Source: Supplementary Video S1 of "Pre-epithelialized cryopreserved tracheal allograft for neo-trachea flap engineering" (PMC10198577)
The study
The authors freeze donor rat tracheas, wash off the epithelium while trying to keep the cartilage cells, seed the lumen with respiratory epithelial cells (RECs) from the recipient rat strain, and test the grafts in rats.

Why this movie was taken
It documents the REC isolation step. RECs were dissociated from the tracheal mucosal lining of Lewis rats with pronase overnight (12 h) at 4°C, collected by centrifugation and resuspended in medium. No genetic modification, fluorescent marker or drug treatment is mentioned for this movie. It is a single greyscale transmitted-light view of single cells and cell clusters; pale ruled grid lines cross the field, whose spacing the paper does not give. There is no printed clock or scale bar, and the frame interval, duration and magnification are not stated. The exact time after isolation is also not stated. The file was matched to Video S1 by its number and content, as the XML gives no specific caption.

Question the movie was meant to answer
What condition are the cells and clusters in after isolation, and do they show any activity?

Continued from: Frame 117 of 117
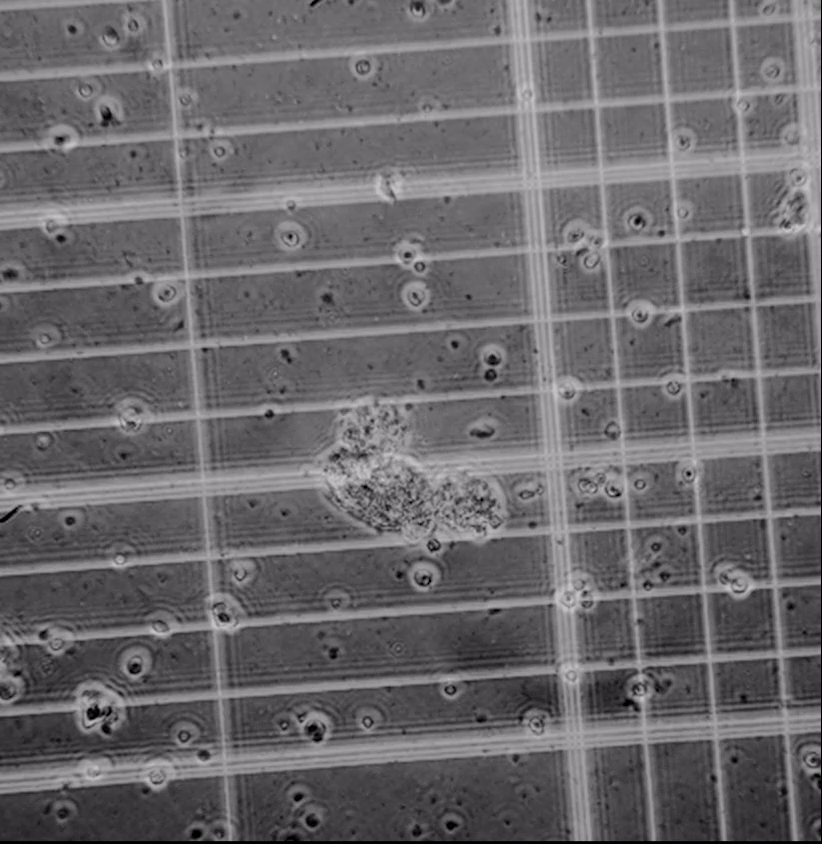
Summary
In the airway lining, ciliated cells spend ATP to drive mucus over a stationary sheet. Once pronase cuts their anchorage, the same beating should move the cells themselves. At frame 1 most cells are single and rounded, with one large lobed remnant still cohesive. It is about 140 µm long if the grid is the improved Neubauer pattern that its line spacings fit. Real times are unknown, so I use frame numbers; many frames repeat, and a short gap falls at frames 20 to 21.

The remnant turns in one sense throughout, with its upper lobe near the pivot. By frame 26 its lower lobe has covered one small cell, begun to carry another and met a large round cell. It slips along that cell until about frame 51, turning slowly, is free by 66, turns somewhat faster to about 81, then slows. The middle lobe turns as a stiff piece, while the lower lobe also rolls or flexes; they never separate. An irregular body nearby rotates steadily in the opposite sense, about one turn per 40 to 45 frames.

A weak current crosses the whole field. Suspended specks drift one way throughout and part around the cluster, while most cells, probably settled, stay put or creep along. The lower lobe eventually swings upstream against this drift, so the current alone does not explain the turn; ciliary torque remains likeliest.

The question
The movie answers partly. Frame 1 shows the condition best: mostly separated, rounded cells, many with smooth outlines, some persistent clusters and dark bodies that may be damaged cells or debris. Activity is supported by the cluster's one-way turning (frames 1, 26, 51, 81, 117), including its upstream swing, and by regular spinning of separate bodies: the irregular body (frames 10, 51 and 96 show similar views) and a single cell beyond the lower lobe that returns to a similar view about every 15 frames. One uniform current would not give neighbours opposite senses and different periods. This suggests that some ciliated cells kept ATP and working axonemes. In other work, healthy airway spheroids spin by ciliary movement, but some beat without rotating (PMC5364668), so still cells may be active too. Cilia are never resolved, and currents acting on a partly held cluster could contribute. Without a viability dye, the living fraction is unknown, and attachment or graft-lining ability is untested.

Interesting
1. The cluster turns in one sense but at an uneven rate. Uneven or coordinated cilia could set the direction. Contact with the round cell could explain the slow phase, and chamber contact, the current, cooling or falling ATP the later slowing. The irregular body keeps nearly the same period, which argues weakly against a general loss of ATP. I am confident of the turning and unsure of the cause. High-speed imaging of cilia with timed ATP and temperature measurements would test this.

2. A small bright elongated body near the left edge travels past a round cell and onward (frames 1 to 117). It keeps the direction of the specks, and a similar bright body on the far side moves in parallel at a similar pace, so it is probably debris or a cell carried by the current. My confidence in swimming is low. Tracer beads at several depths, and fixation followed by acetylated tubulin staining, would settle this.

3. The lobes stay joined while the cluster slides off the round cell, uncovers one small cell and carries another at its tip, partly upstream. Surviving junctions could hold the lobes, while pronase-cleaved surface proteins leave most new contacts weak; mucus or DNA could also be the glue. Cohesion is clear, its cause uncertain. E-cadherin staining, DNase treatment and re-adhesion assays after recovery would help.

